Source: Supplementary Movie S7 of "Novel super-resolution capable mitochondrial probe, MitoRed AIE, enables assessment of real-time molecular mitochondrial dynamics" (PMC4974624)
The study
The authors stain live COS-7 cells with MitoRed AIE, a lipophilic mitochondrial dye, and use 3D single-molecule localization microscopy (dSTORM) and single-particle tracking to test whether it can report mitochondrial dynamics and membrane mobility.

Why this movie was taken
It presents the same kind of localization data at different time scales. Each dot is a detected dye molecule, not a conventional fluorescence image. Colour gives depth in z (bar from -1.00 to 1.00 µm: black and purple lowest, then red, orange, yellow, with white highest). There is one boxed field, in three successive parts: all detected molecules together; a time series at mitochondrial scale, played 30 times faster than real time; then individual molecules, played 6 times slower than real time. Camera exposure for live imaging was 5 or 10 ms; which was used here is not stated. No damaging treatment is mentioned for this movie. Scale bar 2 µm.

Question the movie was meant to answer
What, if any, movement can be seen at the scale of whole mitochondria and at the scale of single dye molecules?

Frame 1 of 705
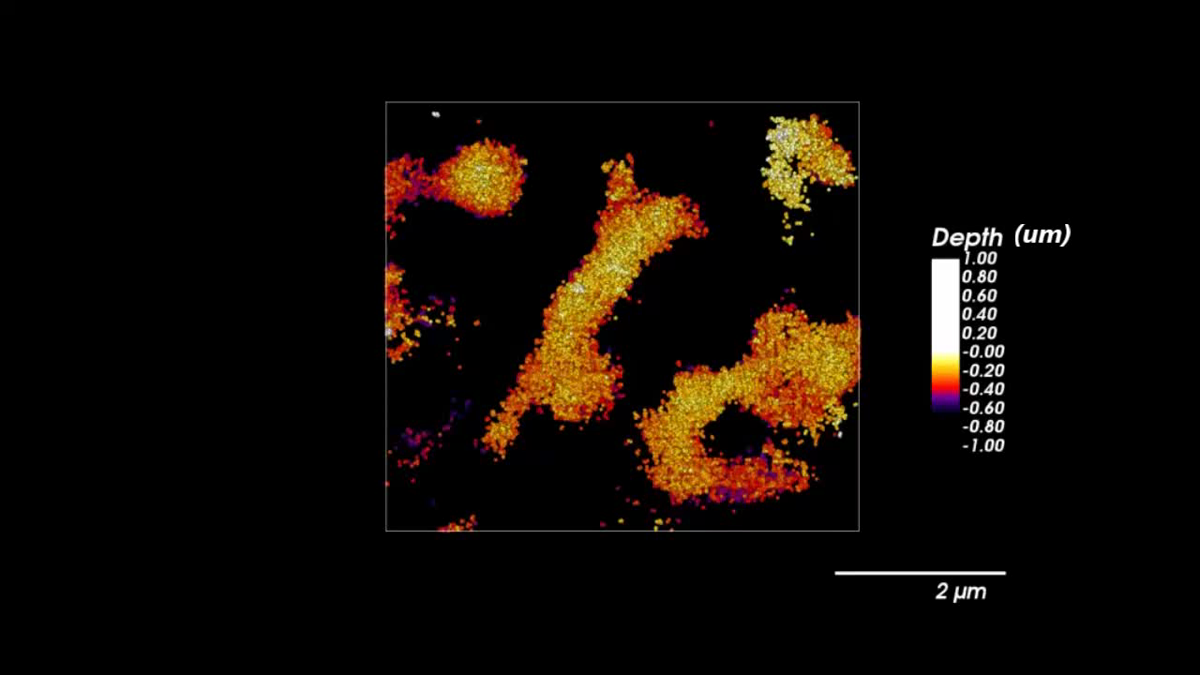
These are mitochondria in a living COS-7 cell, each bounded by a smooth outer membrane around a folded inner membrane whose respiratory complexes drive ATP synthesis. In mammalian cells generally, mitochondria travel along microtubules, bend, fuse and divide over seconds to minutes, while lipids and small lipophilic molecules diffuse within their membranes in milliseconds. The experiment probes both scales, using MitoRed AIE molecules that dissolve into mitochondrial membranes and are located one by one.

Here all detections are pooled, so the dots map where dye was found over the whole recording and carry no timing yet. Dye is strongly concentrated in mitochondria, with few detections in the cytosol between them. One mitochondrion is a rod nearly 3 µm long with a thin extension at each end; a neighbour curves into a hook around a dye-free gap; another has a rounded swelling joined by a narrow neck, which could be a constriction or simply two organelles touching. The rod's midline lies higher than its margins, as expected of a tube's curved upper surface, and the hook's lower arm dips deeper into the cell. The rod's width, roughly 0.7–0.8 µm, is plausible for a mitochondrion but probably includes localization error and any drift or wriggling during acquisition.

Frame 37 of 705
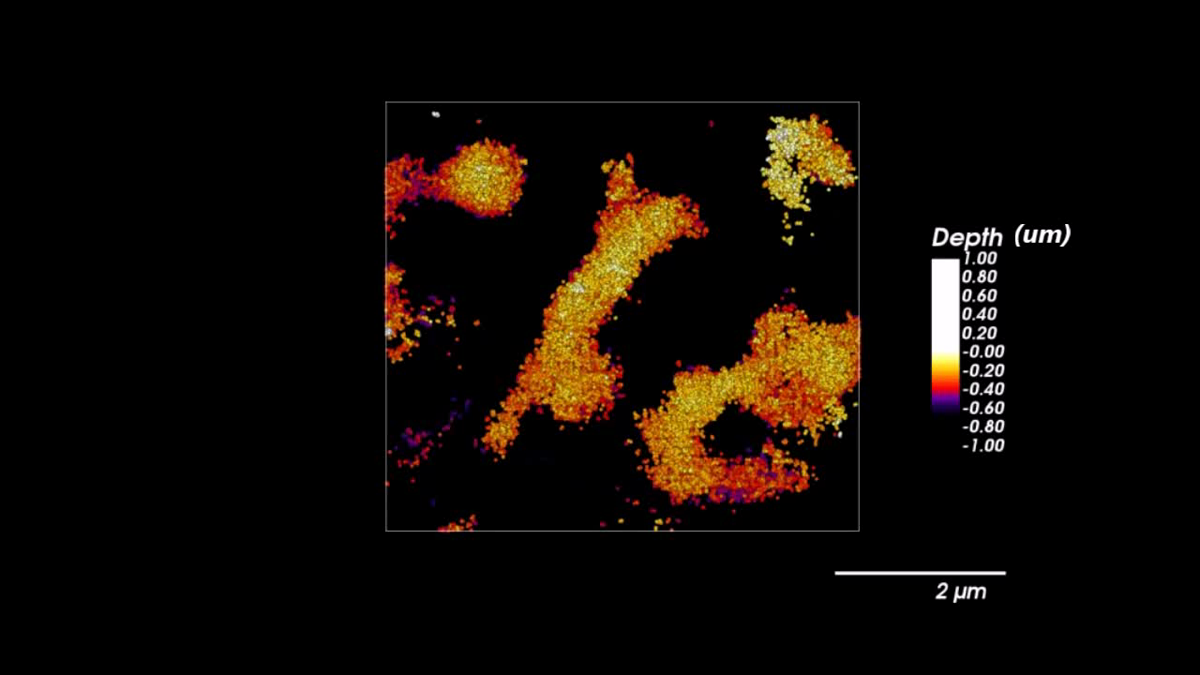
The mitochondria show no change over this interval, and this says nothing about whether they were moving in the cell, because the same pooled map of all detections is still displayed and every dot keeps its place and depth.

The pooled map cannot separate shape from motion either. A tubule that stays still and a thinner one that bends or slides sideways by several hundred nanometres would both leave a solid outline here, and an end that occupied two positions would look like a branch. The thin extension beside the blunt lower swelling of the rod, and the similar pair at its upper end, could therefore be real branches or successive positions of one tip. The nearly dye-free gap inside the hook shows only that little membrane was detected there at any time, not that the hook existed as one continuous shape. Dye diffusion along the membranes is also invisible here, since molecules detected at different times are overlaid.

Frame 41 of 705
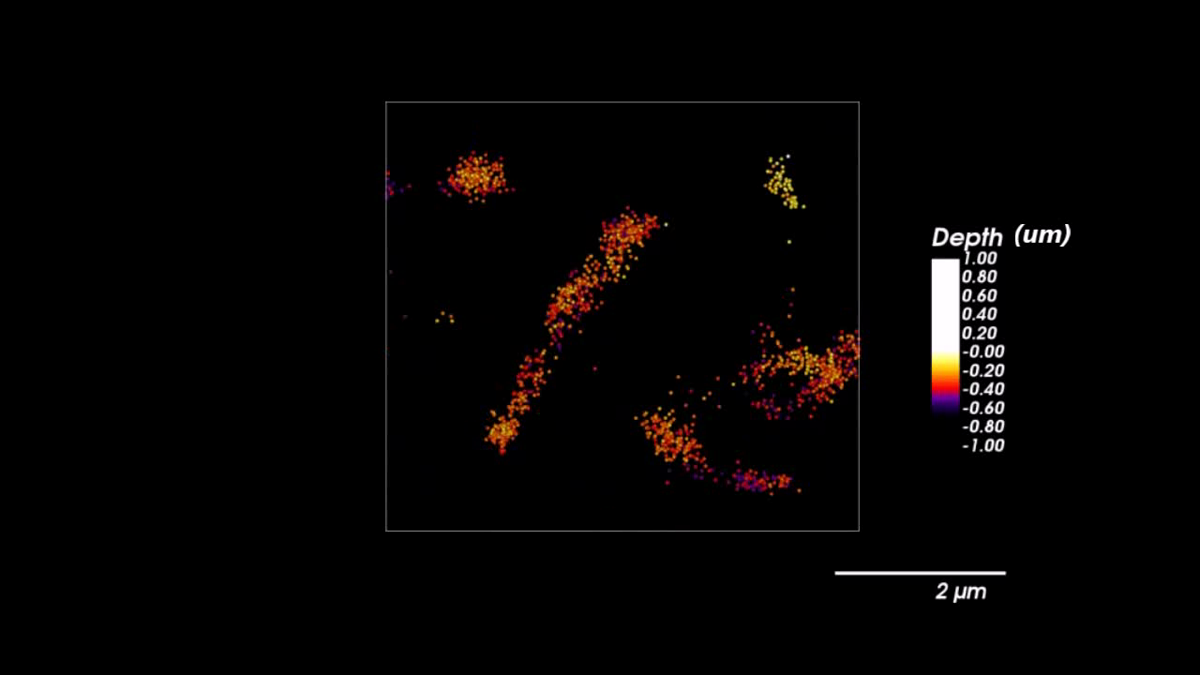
The rod-shaped mitochondrion is a slimmer tubule than the pooled map suggested. The display has switched to the time series, so far fewer detections are shown, and this drop is not dye loss. In this short slice the tubule is about 3.2 µm long and only about 0.4 µm wide, running straight into what looked like a thin lower extension, while the blunt lower swelling beside it is nearly empty. The pooled rod therefore probably superimposes several positions of one narrower tubule, with its lower end swinging sideways by several hundred nanometres. Sparse sampling could also empty a region, so later slices must confirm this.

The hook too is incomplete: its left side and deeper lower arm contain dye, but its upper bridge holds only scattered molecules. The hook may therefore be one bending mitochondrion, or separate ones, overlaid in time. The neighbour beyond it already has a dye-poor centre about 0.3 µm wide below a curved rim, so it may be curled or cup-shaped. No displacement is directly visible yet.

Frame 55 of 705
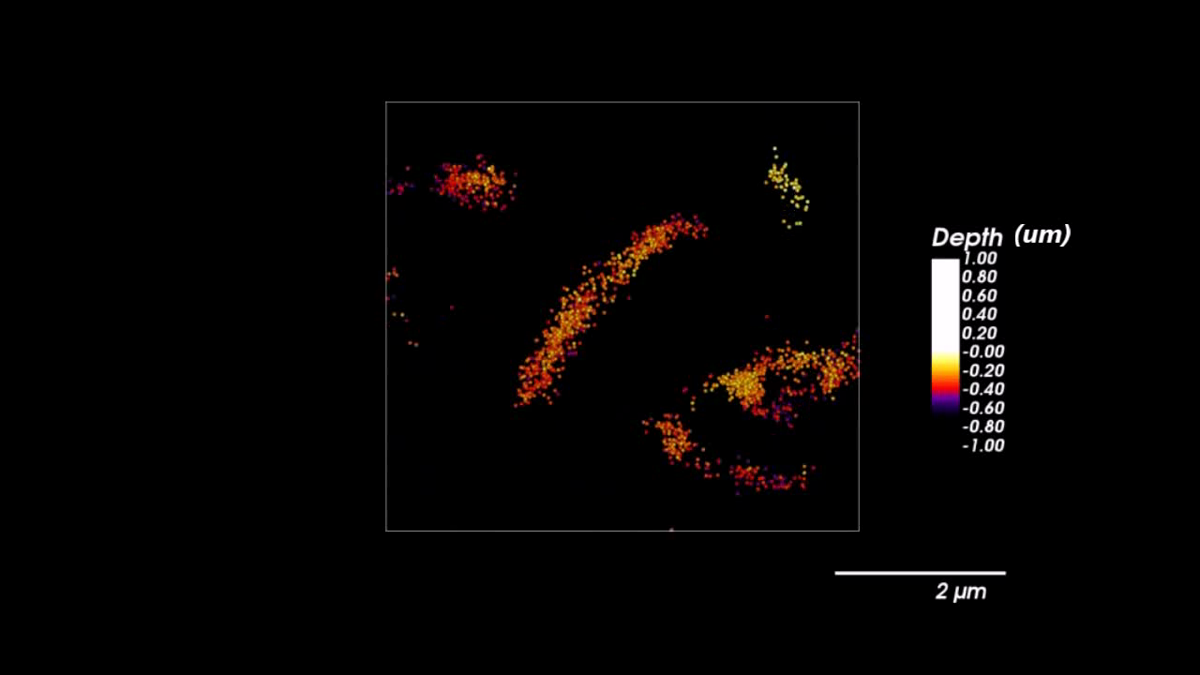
The rod-shaped mitochondrion is moving along its own length, the first displacement actually visible. Its upper end advances first, by about 0.4 µm away from the lower end, which holds its place while the tubule lengthens to about 3.5 µm; the lower end then withdraws by nearly 0.6 µm while the upper end gains a little more, leaving a smoothly curved tubule about 3 µm long. The upper-left mitochondrion keeps its place, so this is not drift of the whole field. The stretch-then-release sequence probably reflects motors pulling the leading end along a microtubule, with the trailing end tethered until it lets go; elastic recoil or a moving cytoskeleton could do the same. The thin lower half ends up thicker, as expected if membrane and matrix redistribute when tension drops. The lower end retracts mainly along the axis, with no clear sideways swing yet.

The right-hand neighbour is briefly a ring about 1 µm across around a dye-poor centre about 0.3 µm wide. A dense, shallower patch then appears in the part of its rim facing the hook, while an arch and a deeper lower rim still enclose the centre: either that rim lifted and bunched, or dye was detected there in a burst. The hook's lower arm stays nearly put, and its gap from the neighbour persists, favouring separate organelles.

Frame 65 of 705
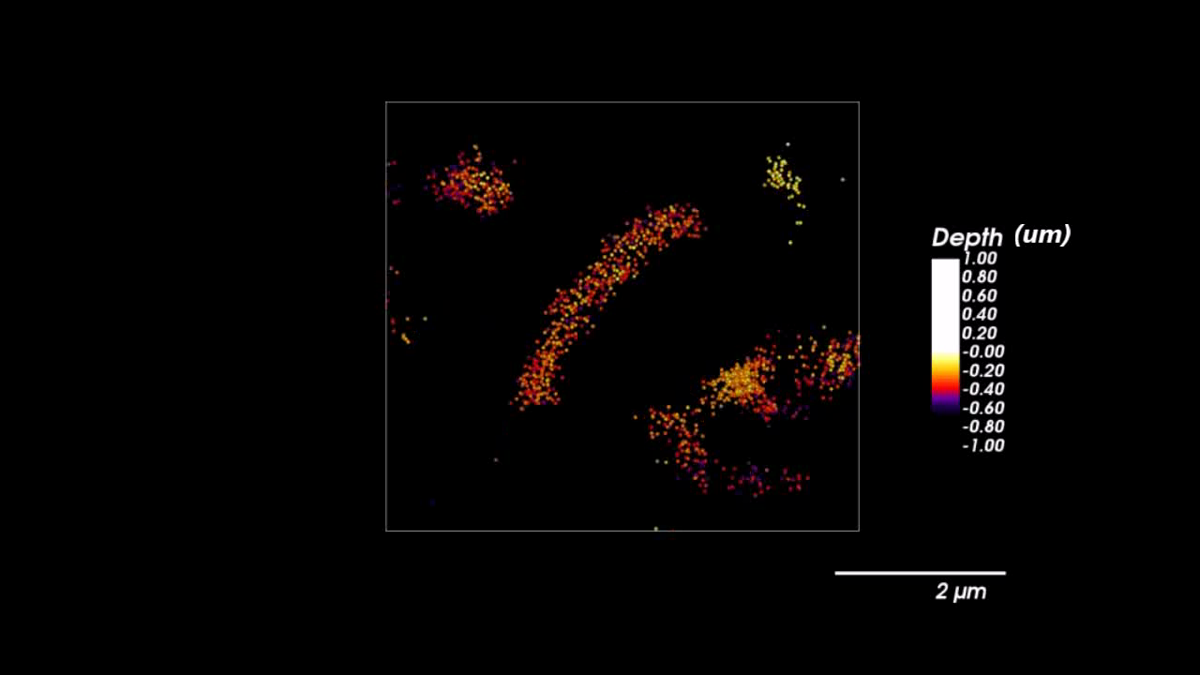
The tubule has stopped travelling and is probably changing shape in place: both ends stay near where they were while its middle thins and then fills again. Midway, only a sparse bridge of dye, perhaps 0.3 µm wide, joins two dense halves, yet by the end detections spread evenly along a smooth curve about 0.4 µm wide. The tubule probably narrowed briefly, as mitochondria elsewhere do under tension or where ER or the fission machinery squeezes them, and then relaxed without dividing. Patchy sampling of blinking dye could also mimic this, so one thin slice does not establish a constriction, and no break is visible.

The dense, shallow tip of the right-hand neighbour persists, so a momentary burst of detection is now less likely than a lasting shallower or dye-rich region. Scattered molecules now nearly bridge the gap between that tip and the hook, weakening my case for separate organelles; they may be touching or connected by a thin neck.

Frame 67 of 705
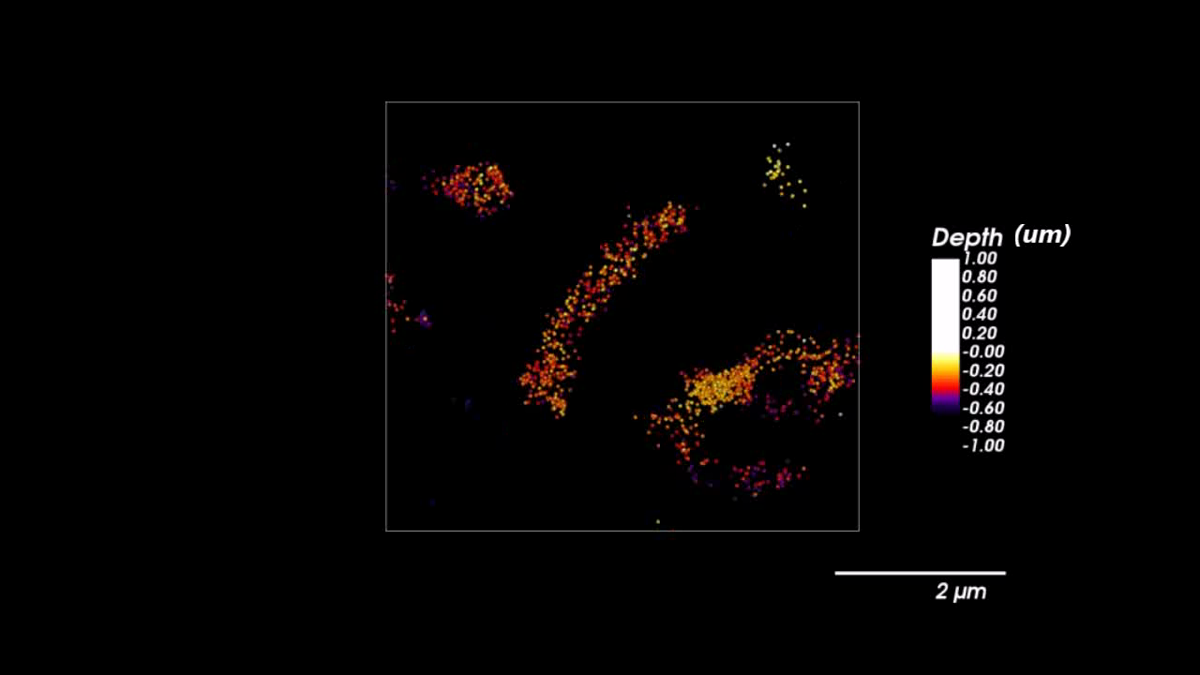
The dye-rich, hook-facing side of the right-hand mitochondrion is advancing toward the hook. Its dense, shallow patch has lengthened and its densest part has moved by about 0.4 µm, while the arch behind it, the upper rim of the ring, is now a narrow strand leading back to the body and the lower rim is sparse. A rim drawn outward while the rear stays put would thin the membrane between them this way, so motor pulling is a reasonable guess, though the strand is sparsely sampled. The patch's keeping its density and depth as it moves supports a real dye-rich region rather than a detection burst.

Molecules now run almost continuously from this patch to the hook's side, with no step longer than about 0.1 µm, and equally back to the body of the neighbour, while the hook's deeper arm stays in place. The patch therefore touches or joins both organelles, but localizations alone cannot show fusion.

The long tubule has fewer detections, its upper end is about 0.2 µm shorter, and its lower end looks broader. It may be easing back slightly, but sparser sampling could explain much of this.

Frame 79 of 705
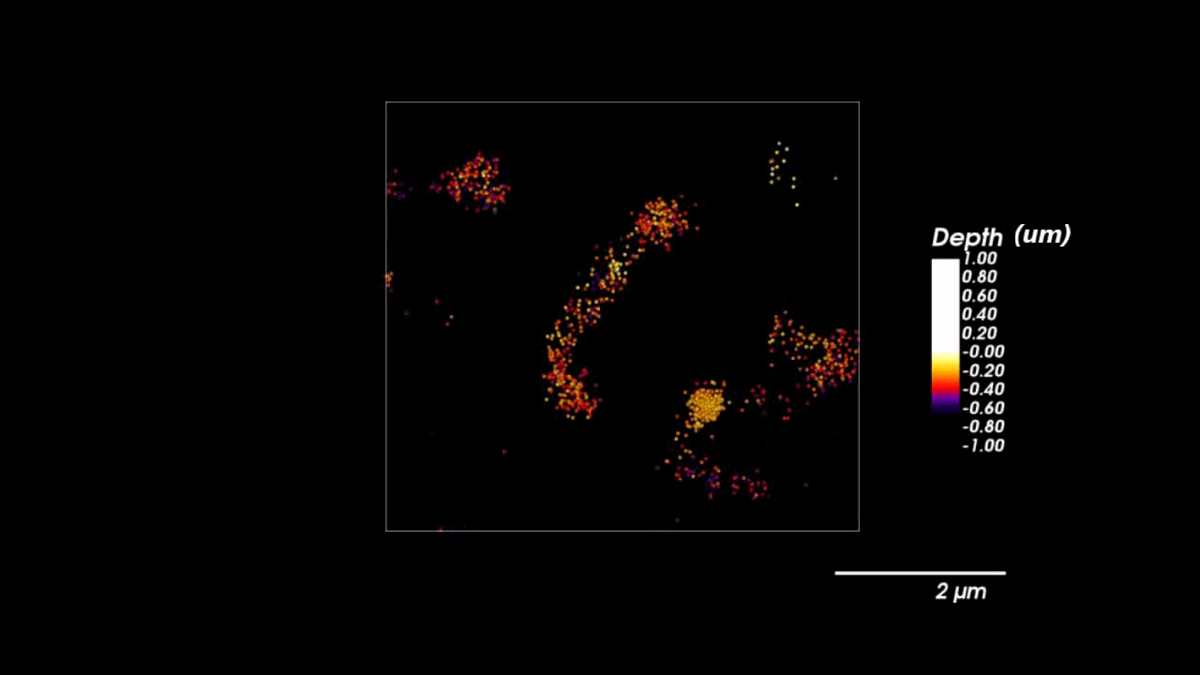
The dense, shallow dye-rich domain is pulling away from the right-hand mitochondrion and rounding up beside the hook. It was elongated, about 0.8 µm long. The strand behind it thins first, then the domain contracts into a compact ball roughly 0.5 µm across, shifted about 0.25 µm toward the hook. A gap of about 0.3 µm with only a few deeper molecules now separates it from the right-hand body, while a sparse trail with no step longer than about 0.12 µm links it to the hook's side and lower arm. Membrane that began as the neighbour's rim thus seems to be passing to the hook. Recoil after a stretched neck parts would round a domain like this, so fission from the neighbour after joining the hook is possible, but a very thin, undersampled tether could remain, and two organelles could simply overlap.

The long tubule is bending: its lower end swings toward the hook by 0.3–0.4 µm, so sideways motion does occur. Its upper end swells into a bulb above a sparse neck that persists across successive slices. This makes real narrowing more likely than before, although no clear break is visible.

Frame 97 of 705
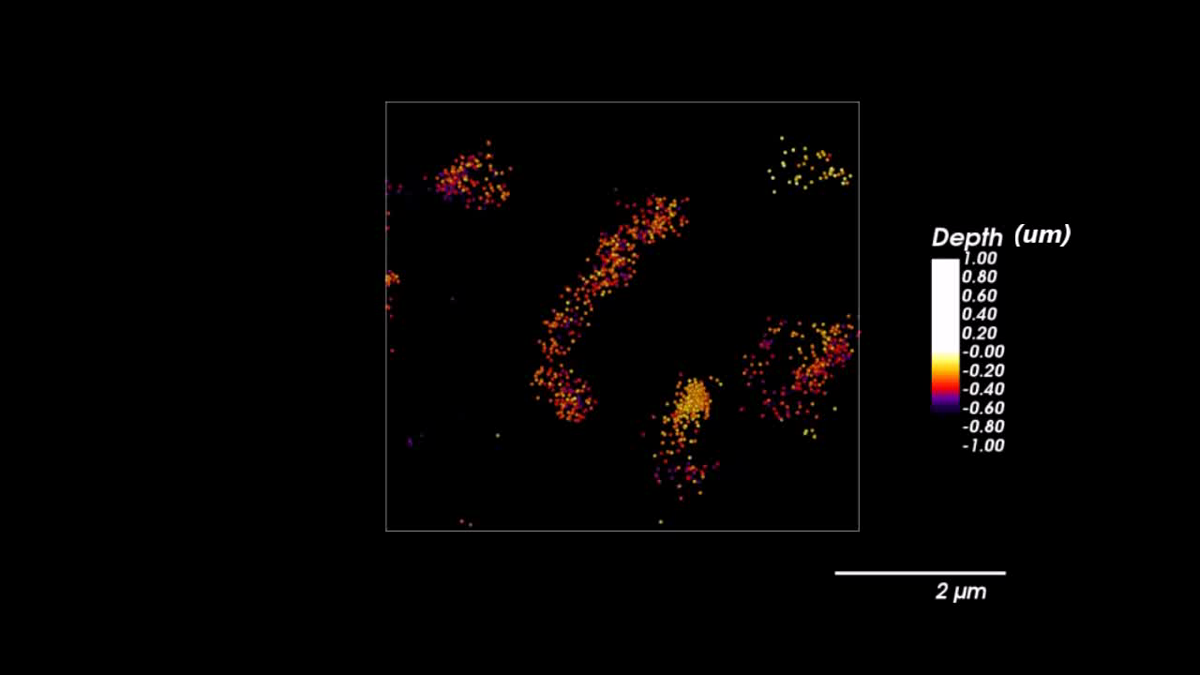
The dye-rich ball, which began in the neighbour's rim, is now behaving as part of the hook-shaped mitochondrion. It shifts by only about 0.2 µm, then elongates toward the hook's deeper arm as the sparse trail between them fills into a continuous, tapering connection. The change of partner is what fusion with the hook followed by fission from the neighbour would look like, and such paired events are common in HeLa and mouse embryonic fibroblast mitochondria (PMC3359327). Overlapping organelles that never fused would look the same here. Meanwhile the arm's far end loses its detections, shortening it by roughly 0.5 µm, so the organelle is probably drawing that end in and straightening, though undersampling could exaggerate this.

On the other side, a line of molecules barely one dot wide twice reaches toward the right-hand mitochondrion, then is absent again, leaving a gap of about 0.3 µm. A very thin membrane tether may have persisted or re-formed, so completed fission is not certain, and whether it has now parted is unclear.

The long tubule's upper neck refills, so that narrowing was either reversible or undersampled. Thinner stretches now lie lower down, as expected of shifting membrane or patchy sampling, and the tubule shows no lasting break.

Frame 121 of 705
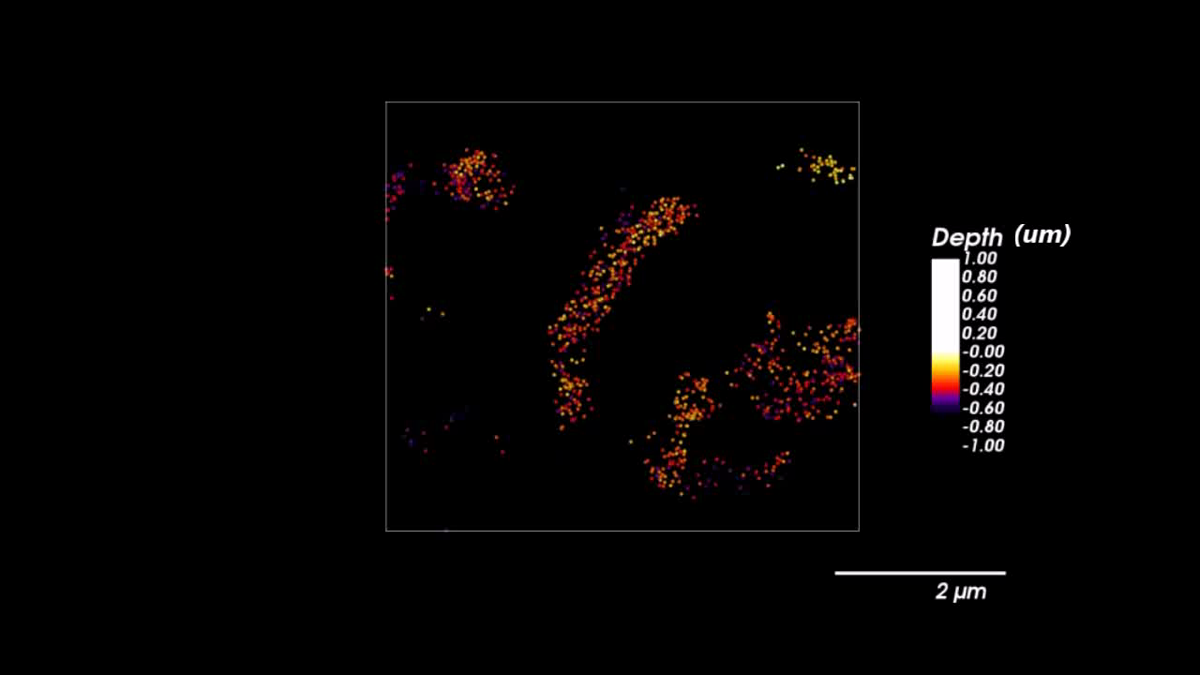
The hook-shaped mitochondrion is unfolding, and its dye-rich ball does not last. The ball first slumps toward the deeper arm, then spreads into an irregular domain with a short-lived side bulge. By the end it is a slim, sparser column joined to the arm, lying slightly deeper than the ball did. Freely diffusing dye should even out quickly within a continuous membrane, so the long-lived patch was probably compactly folded or swollen membrane that has now been drawn out, though local dye loss could contribute.

Meanwhile the deeper arm's far end reappears step by step, roughly 0.8 µm farther out, restoring the open hook. The earlier shortening was therefore reversible, or partly undersampling. Scattered molecules reach toward the right-hand mitochondrion, but no continuous bridge forms.

The long tubule's lower end first kicks farther toward the hook, then swings back as its bend relaxes. A sparse stretch remains above that end, but similar ones have refilled before, so I would not call it division.

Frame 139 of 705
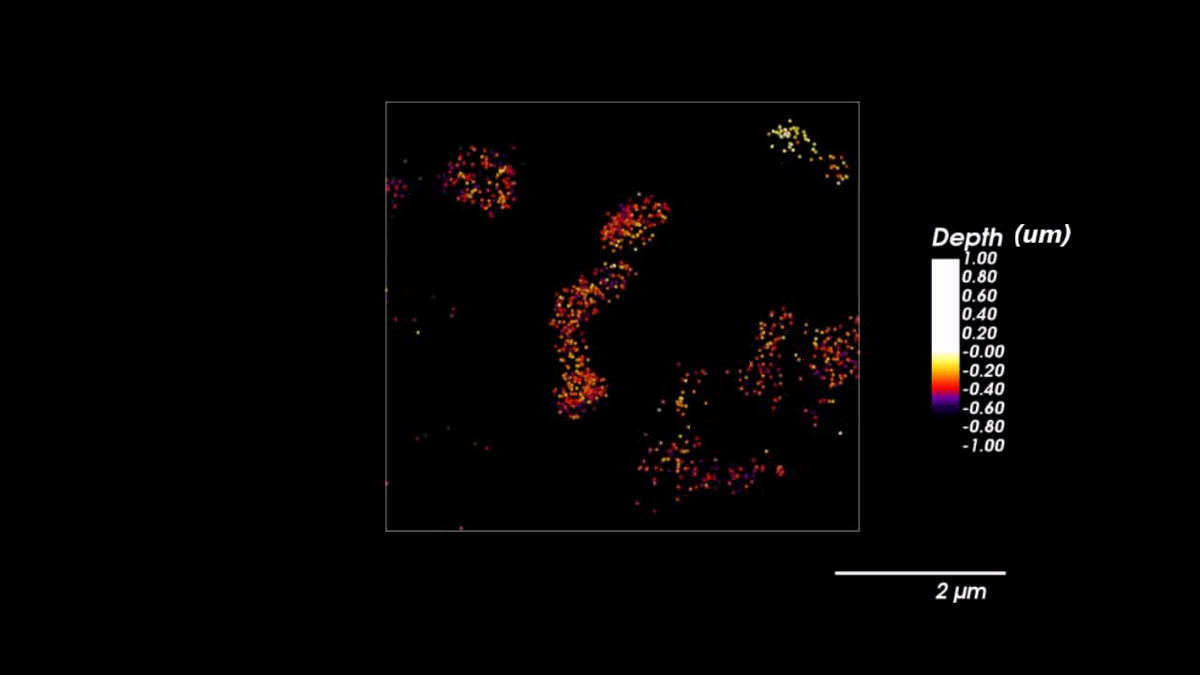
The right-hand mitochondrion is showing its ring form again, then a broken arc. As in the first slices of the series, its centre is nearly empty of dye, now for two successive slices, leaving a rim nearly 1 µm across around a hole about 0.4 µm wide; the lower rim then fades, leaving a slim column beside the hook and a denser body farther away. The return of a hole in nearly the same place suggests a lasting curled, hollowed or cup-like shape rather than random undersampling or a newly formed opening. The final separation could be fission, or simply unsampled membrane.

The long tubule draws its upper end back by about 0.3 µm and kinks into a shallow S, while its lower end fills and thickens. The sparse stretch I noted above that end has refilled, so it was not division. A nearly dye-free gap just under 0.2 µm now isolates an upper piece nearly 0.8 µm long. It crosses the whole tubule, which makes it a possible fission site, but it is no wider than earlier sparse breaks that refilled, and the tubule was continuous one slice earlier, so it must persist or widen to count.

The hook's upper column thins to scattered molecules.

